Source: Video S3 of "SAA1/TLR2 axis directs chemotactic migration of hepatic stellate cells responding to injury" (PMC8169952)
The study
The authors ask what draws hepatic stellate cells to sites of liver injury. They test serum amyloid A1 (SAA1), an acute phase protein made by hepatocytes, and candidate receptors including TLR2, in mouse injury models and cultured cells.

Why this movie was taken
It is an agarose spot migration assay with LX-2 cells, a human hepatic stellate cell line, in which both TLR2 alleles were disrupted by CRISPR/Cas9. Drops of 0.5% low-melting agarose containing recombinant human SAA1 are set on the culture plate and cells are added in suspension. Companion movies show LX-2 cells with SAA1 spots or PBS spots. This is greyscale phase-contrast time-lapse of live cells, with no fluorescent marker shown. Single panel; the smooth, curved-edged area at left is presumably the agarose spot (not labelled). The printed clock runs from 0 to about 39 h 52 min over 93 frames, about 26 min apart if evenly spaced. Scale bar 100 µm.

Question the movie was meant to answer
How do LX-2 cells lacking TLR2 behave over time around an agarose spot containing SAA1?

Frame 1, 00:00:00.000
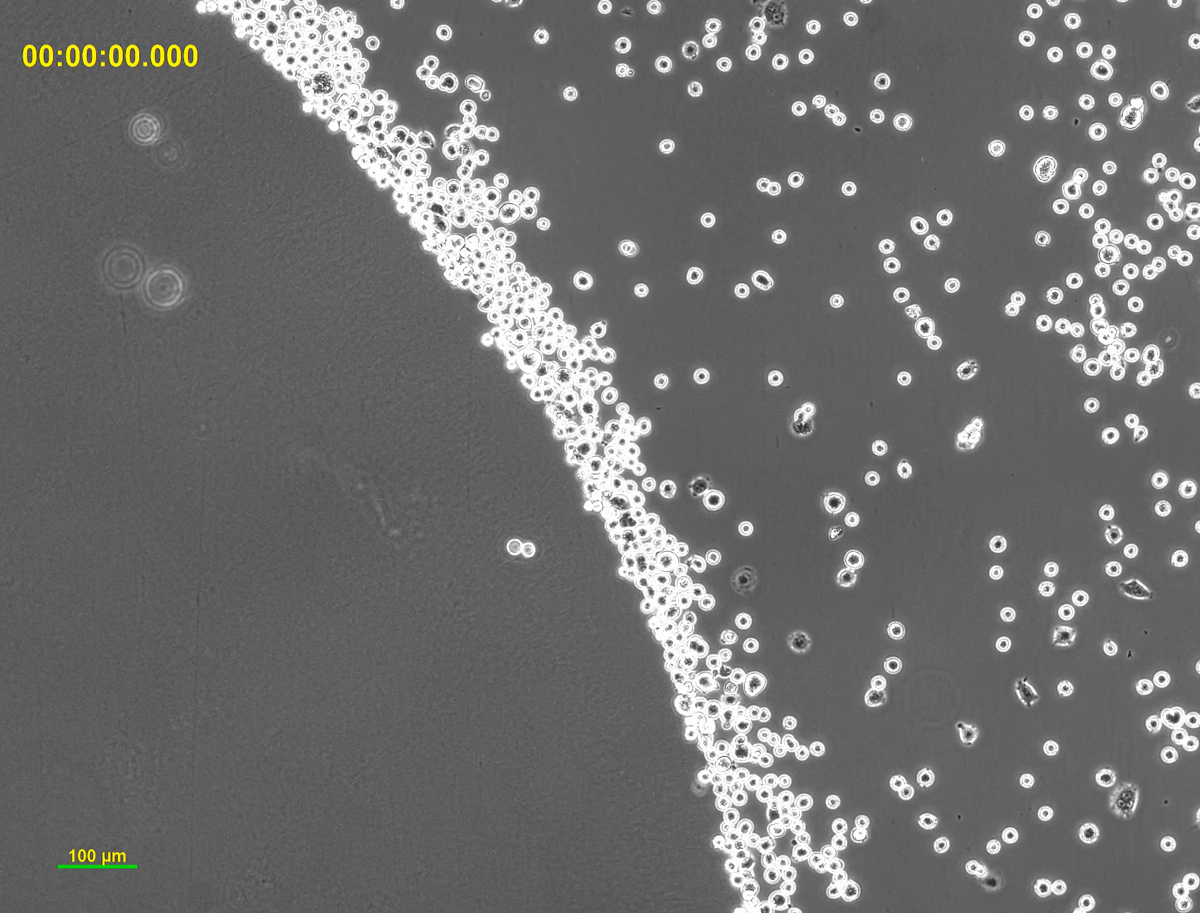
These are LX-2 hepatic stellate cells lacking TLR2, newly settled beside an agarose drop loaded with SAA1. In injured liver, stellate cells turn into contractile, migratory, matrix-producing myofibroblasts, and hepatocyte-made SAA1 is being tested as a cue that draws them in. Here the gel should leak SAA1 into the medium as a gradient that flattens over hours. Agarose offers almost no adhesion, so cells that enter the spot would probably crawl on the plastic beneath it. TLR2 is a surface receptor that in other cells signals through MyD88 to NF-κB; removing it asks whether cells still spread, move and cross into the spot without that candidate SAA1 sensor.

At time zero nearly all cells are still round and phase-bright, so they are barely attached and have not built the lamellipodia and adhesions needed to crawl. Only a few out on the open plastic look darker or angular, probably the first to spread. Cells are packed several deep along the gel margin, but round cells cannot have migrated there; they most likely slid off the drop and collected at its foot. The spot is almost empty, apart from a bright pair inside the margin and a few out-of-focus bodies, probably resting on top of the gel. The crowded rim is therefore the starting condition, not evidence of attraction.

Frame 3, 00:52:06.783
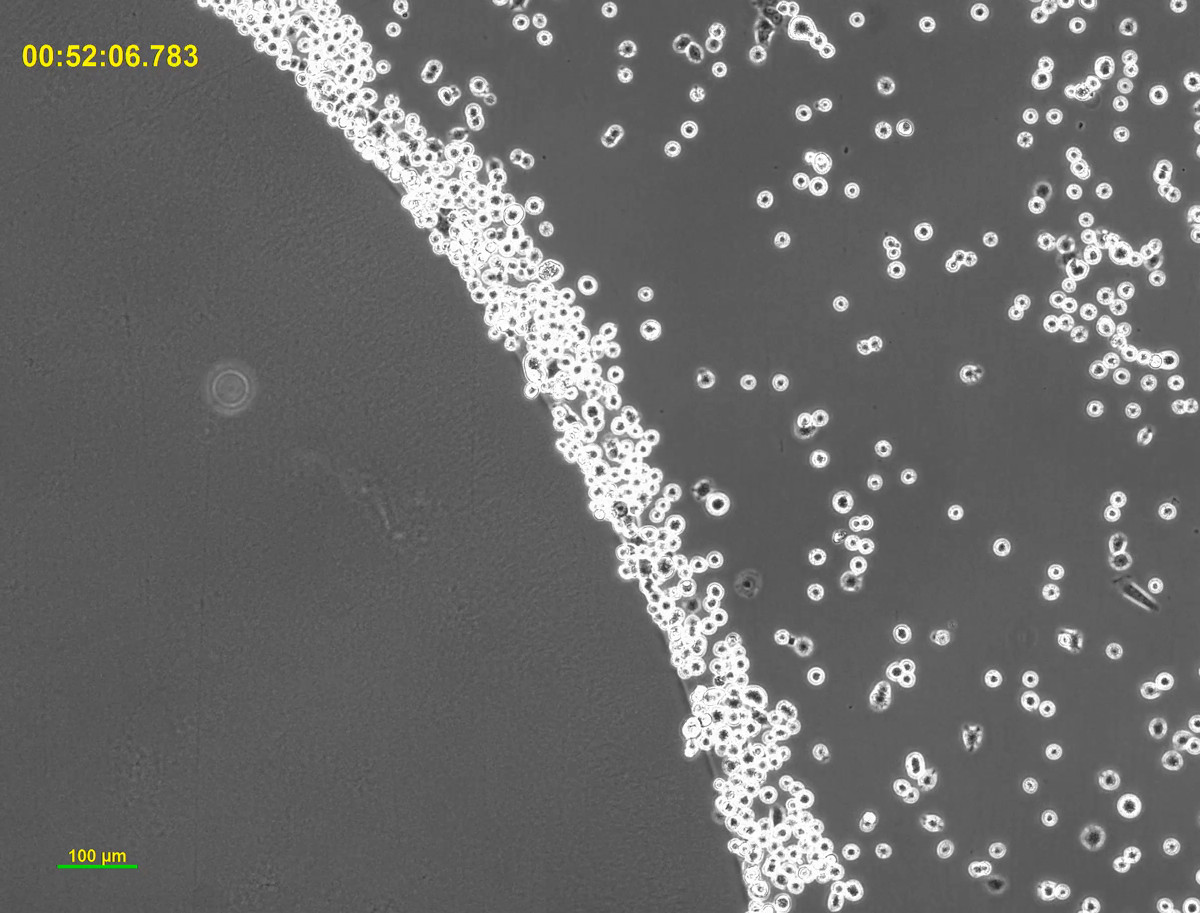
The TLR2-null cells are still attaching, and almost none has become migratory. Most remain round and phase-bright, and many are displaced by tens of micrometres between frames without any visible protrusion. That suggests weakly held cells rolling or drifting in the medium, not crawling. A minority stay put, including a flat, dark cell near the rim and an angular cell out on the plastic that lengthens into a spindle within the first half hour. These have probably engaged integrins with adsorbed matrix proteins and begun organizing actin, so losing TLR2 does not prevent early spreading.

Loose cells increasingly sit in pairs and short chains, probably sticking where they bump together. At the rim, the pile loosens and leaves stretches of the gel edge bare; settling or drift could do this, so it is not evidence of repulsion. The bright pair inside the margin is gone and the out-of-focus bodies have shifted, which fits unattached cells above the gel. No cell has crawled into the spot.

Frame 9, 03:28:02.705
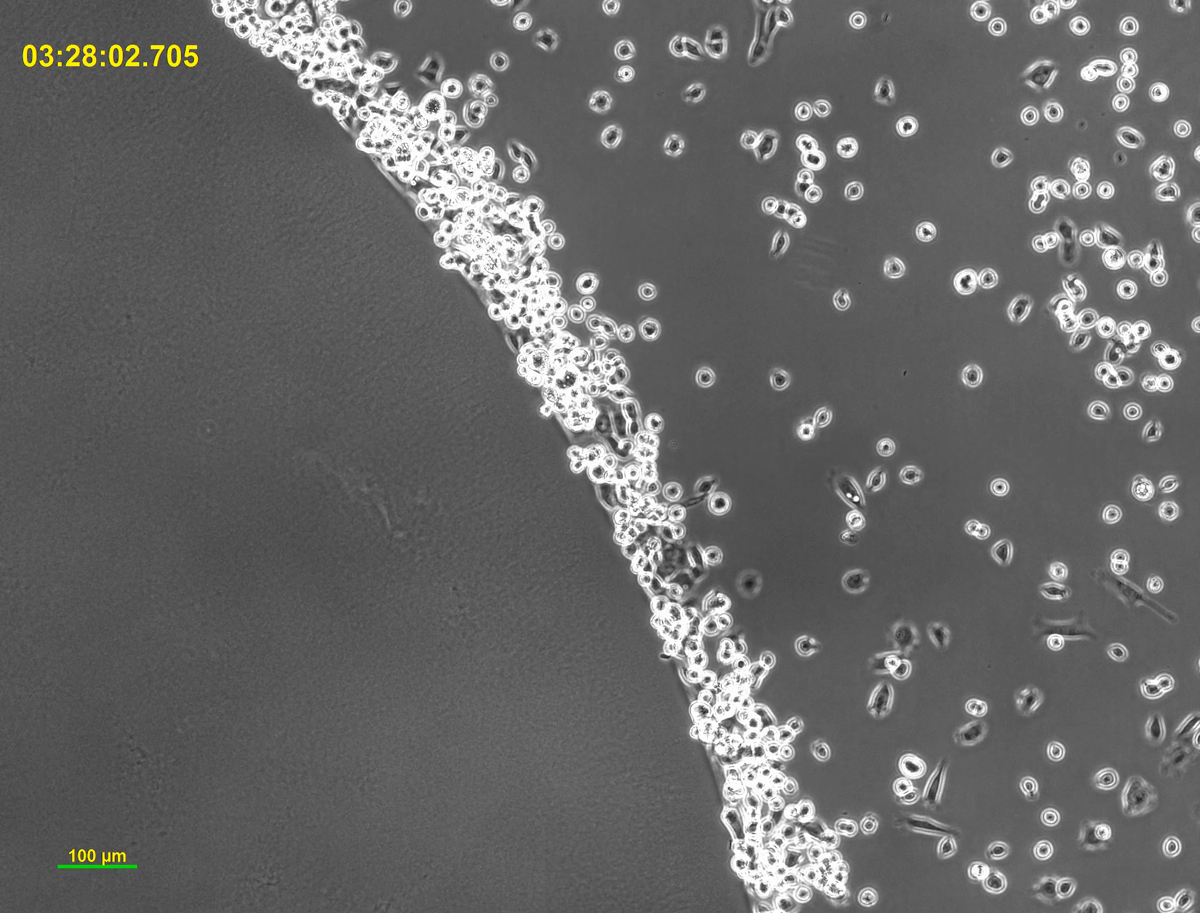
The TLR2-null cells are now moving from passive settling to firm attachment and spreading. Drift between frames lessens after the first hour or so, and a growing minority on the open plastic turn dark and angular or draw out into spindles. The early spindle stays near where it attached and lengthens to roughly 100 µm, so integrin adhesion and actin-driven protrusion work without TLR2. Many cells are still round at three and a half hours, but so is a similar share in the two companion movies of the parental line, so slow spreading is not a sign of losing the receptor.

In the crowded rim, dark elongated cells emerge from about two hours between and beneath the round ones, while other cells draw together into compact bright clumps. Cells touching plastic are probably spreading, whereas those stacked above can hold only their neighbours. The spindles share no orientation toward the gel, and some lie far from it, suggesting ordinary spreading more than a response to SAA1. No cell has visibly crawled into the spot.

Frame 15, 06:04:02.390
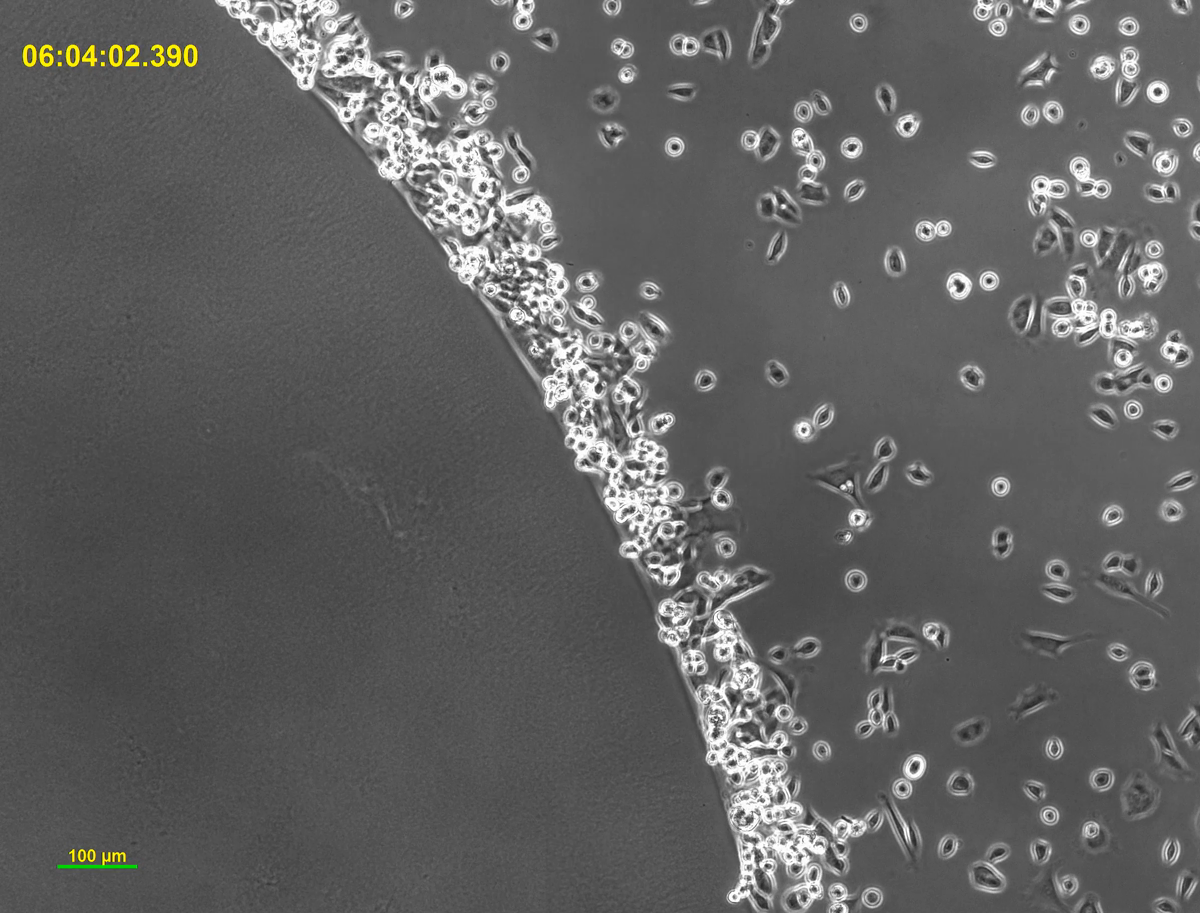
The TLR2-null cells at the rim are converting a loose pile into an attached, spreading layer. Round cells give way to dark, elongated ones along much of the band, probably as more cells reach plastic and flatten. From about five hours, some push out of the band onto bare plastic: one extends a thin, broad lamella and another a stout spindle, both directed away from the gel. Free adhesive space and contact inhibition by crowded neighbours could explain this direction, so it need not mean that SAA1 repels them.

On the open plastic, one narrow cell fans out into a triangle by about 04:46, then holds its place. Its broad, thin edge is probably an actin-driven lamellipodium, so these cells can build protrusive machinery without TLR2. The first likely division is also visible: an isolated, already spread cell rounds up by 03:54, is a doublet at 04:20, and its two halves flatten side by side by 05:12. Spreading remains uneven, with many cells still round, and most spread cells change shape more than position. The gel edge now lies bare along much of the rim, and no cell has visibly crossed it.

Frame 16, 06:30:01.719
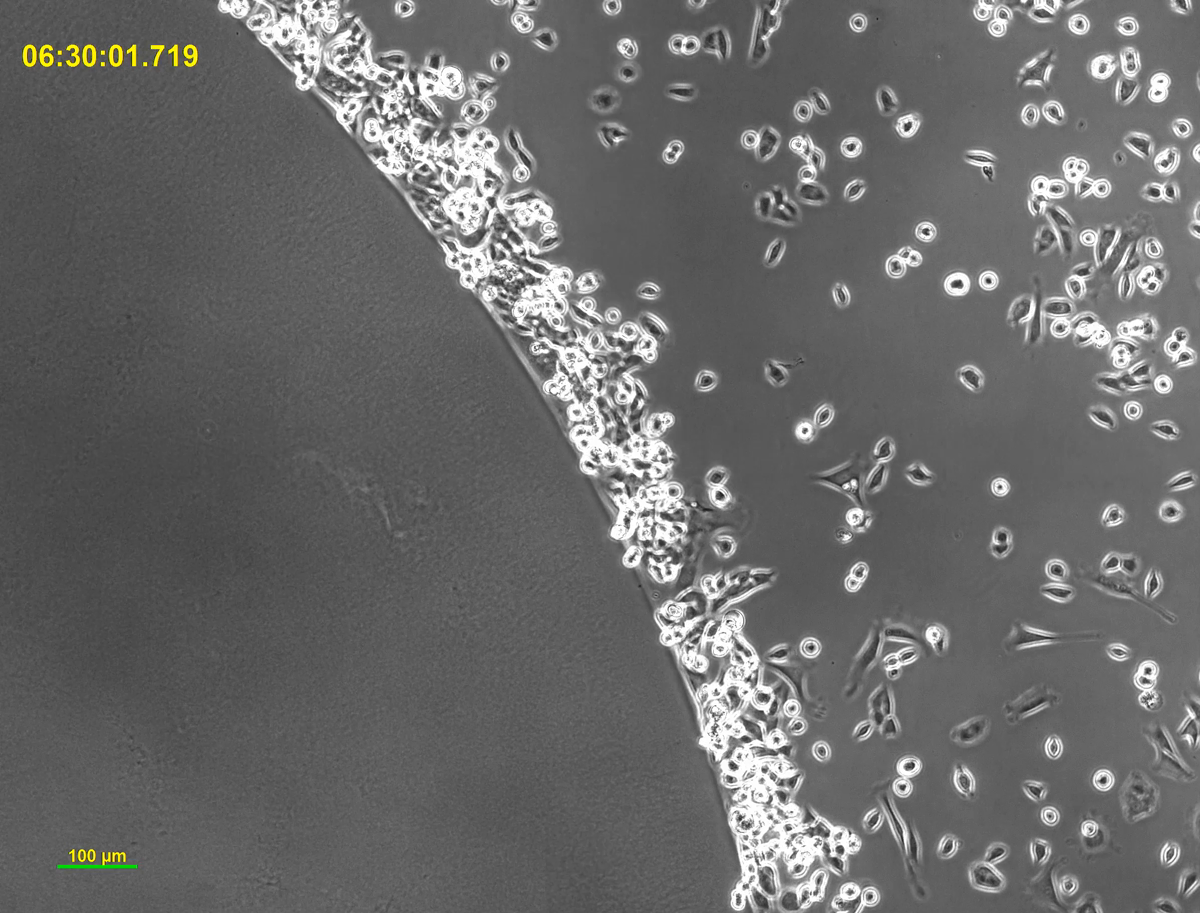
The attached TLR2-null cells are polarizing, drawing out protrusions while their bodies stay almost in place. On the open plastic, one cell lengthens from its small group into a spindle, and another forms a broad front with a long, thin process behind it. Such asymmetry probably reflects actin-driven protrusion balanced by myosin contraction, the machinery for crawling. These axes point in various directions, with no shared alignment toward the gel. At the rim, the broad lamella persists and a lower cell extends a thin, ruffled edge outward; none crosses into the spot.

Two isolated cells, one near the rim and one farther up the plastic, were flattened, had rounded up by 06:04, and are tight doublets at 06:30 where they sat. No neighbour lies close enough to have drifted in, so mitosis and cytokinesis are the likely reading. Some pairs I earlier attributed to sticking may also be daughters, so cell number alone would be a poor measure of migration.

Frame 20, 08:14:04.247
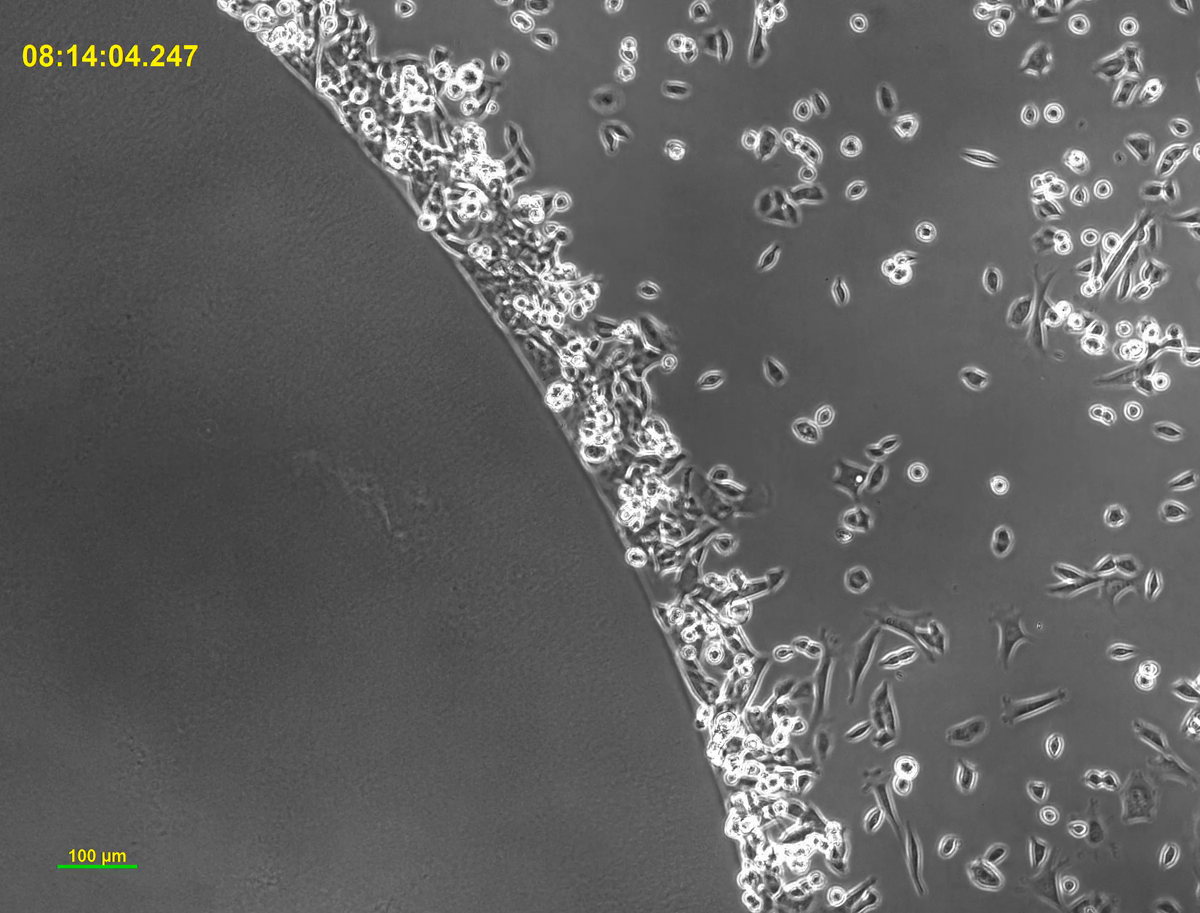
The TLR2-null cells are consolidating the rim into an attached layer. Dark, elongated cells replace round ones over more of the band, and the remaining round cells are gathered into tighter bright clumps that probably sit on top. Some slender cells now lie along the foot of the gel rather than pointing into it, which suggests that the edge guides or blocks them. On the outer side, spindles extend into free space, one standing almost clear of the lower band. The gel interior stays empty.

On the open plastic, the cell with a broad front and long rear process withdraws that process by 07:48 and becomes a compact, several-pointed cell whose body has hardly moved. Myosin-driven rear contraction and adhesion release therefore probably work without TLR2, but this is a change of shape more than a step toward SAA1.

A third isolated cell gives clearer evidence of division: it is round at 06:30, a doublet at 06:56, and by 08:14 two dark, flattening halves joined at a narrow waist. The two earlier doublets are less certain. The one near the rim shows two halves with a bright line between them at 07:22 and then a single outline, so its daughters may be pressed together or may have fused back after failed cytokinesis; the one on the upper plastic becomes a single bright, irregular body.

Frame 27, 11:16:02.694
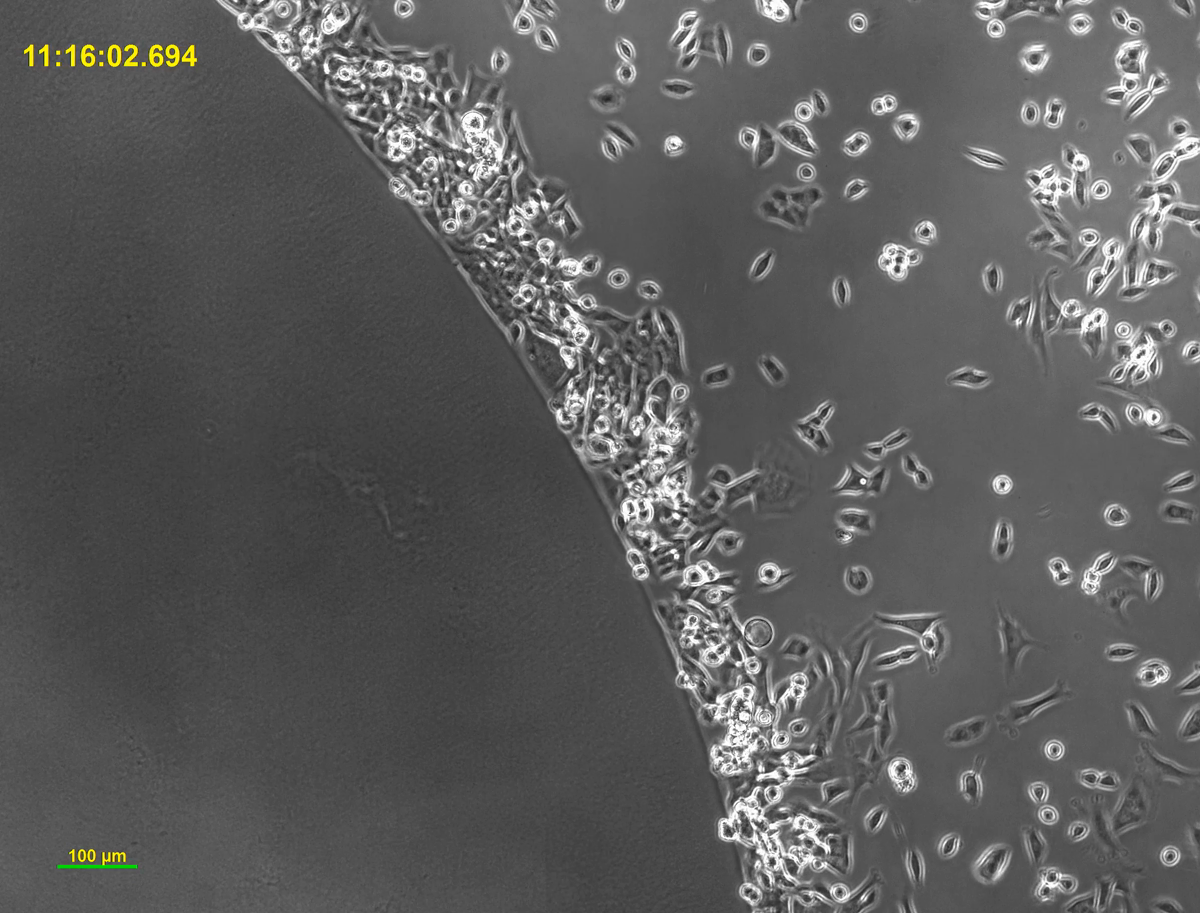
The TLR2-null cells at the rim are now moving outward as well as spreading, turning the band into a cohesive layer. Its bright round caps thin out over a mesh of flat, elongated cells, probably as stacked cells reach plastic or squeeze between neighbours. From about 09:30, one stretch swells into a smooth-edged bulge of roughly parallel cells facing open plastic. Crowding and cell-cell contact could align them this way, with free space at the front.

Just below, the broad-lamella cell advances some tens of micrometres and is now a thin, flat cell outside the band, followed by an elongated neighbour. This is the clearest rim migration so far, so crawling does not require TLR2, but it leads away from the SAA1 spot. Flat cells press against the gel foot without crossing it.

On open plastic, one small group flattens into a compact island, while several round cells become pairs or angular cells. Some division is probable, but mitosis is not resolved.

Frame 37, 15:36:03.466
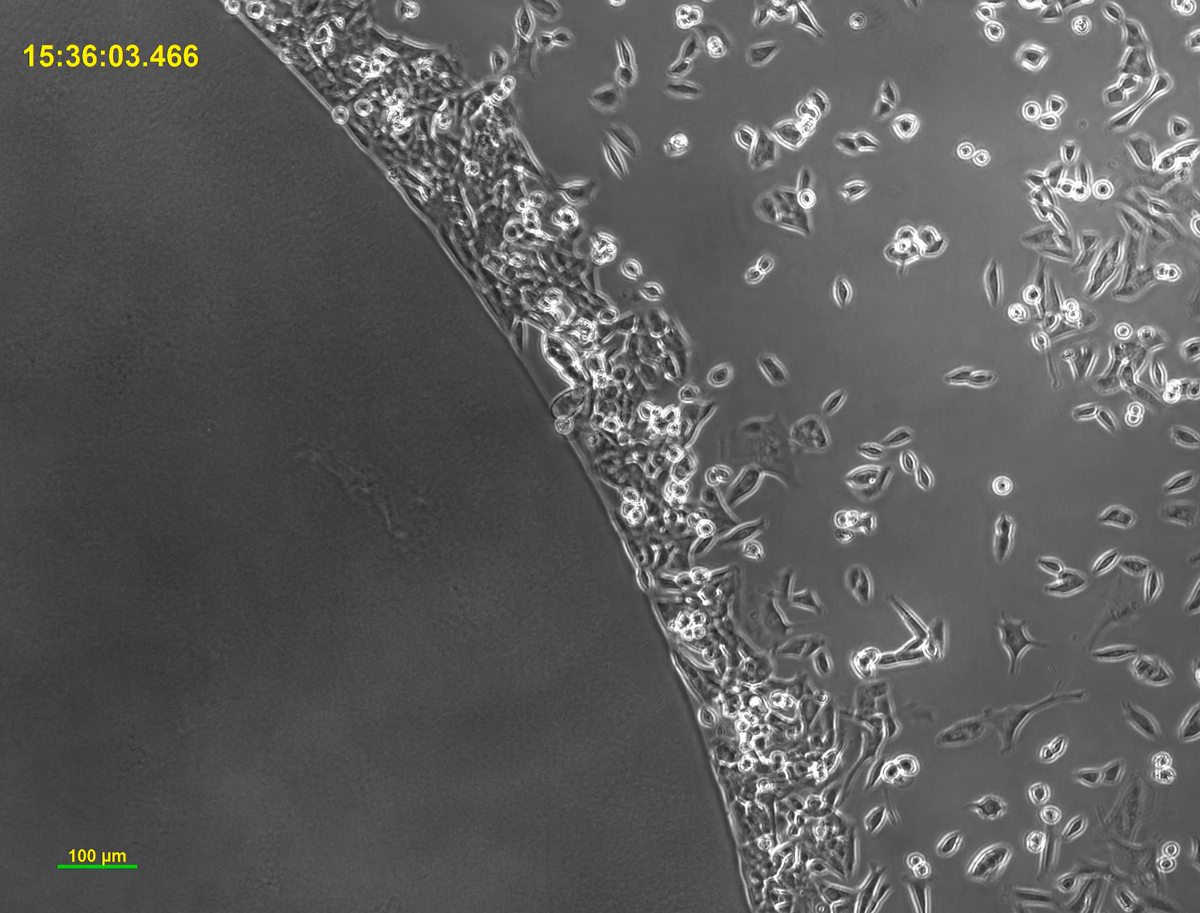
The TLR2-null cells keep dividing as they spread, so growth adds to the population around the spot. On the open plastic, a narrow spindle facing the rim rounds up by about 14:18 and has become two joined bodies by 15:36; a second isolated spindle farther out shortens, rounds up by about 13:00 and is a pair of round cells by 13:26 to 14:18. A third cell in a small group rounds by 12:34 and gives two bodies that re-spread. Spread cells that round and then pair at one spot strongly suggest mitosis, although chromosomes are not visible.

Along the rim, bright caps continue to thin out over a compact layer of flat cells. The upper bulge stops advancing, and its once-parallel cells become more irregular, while the lower band fills into a broad lobe around earlier outgrowing cells. Spreading, division and crowding could together produce this.

At the gel foot beside the upper bulge, one very broad, flat, granular cell lets go between 13:52 and 14:18. It draws back from the gel into a thick, bright-edged lens, leaving a smooth gap that lasts to 15:36. Actomyosin tension probably exceeded adhesion along that edge. No cell visibly enters the SAA1 spot.

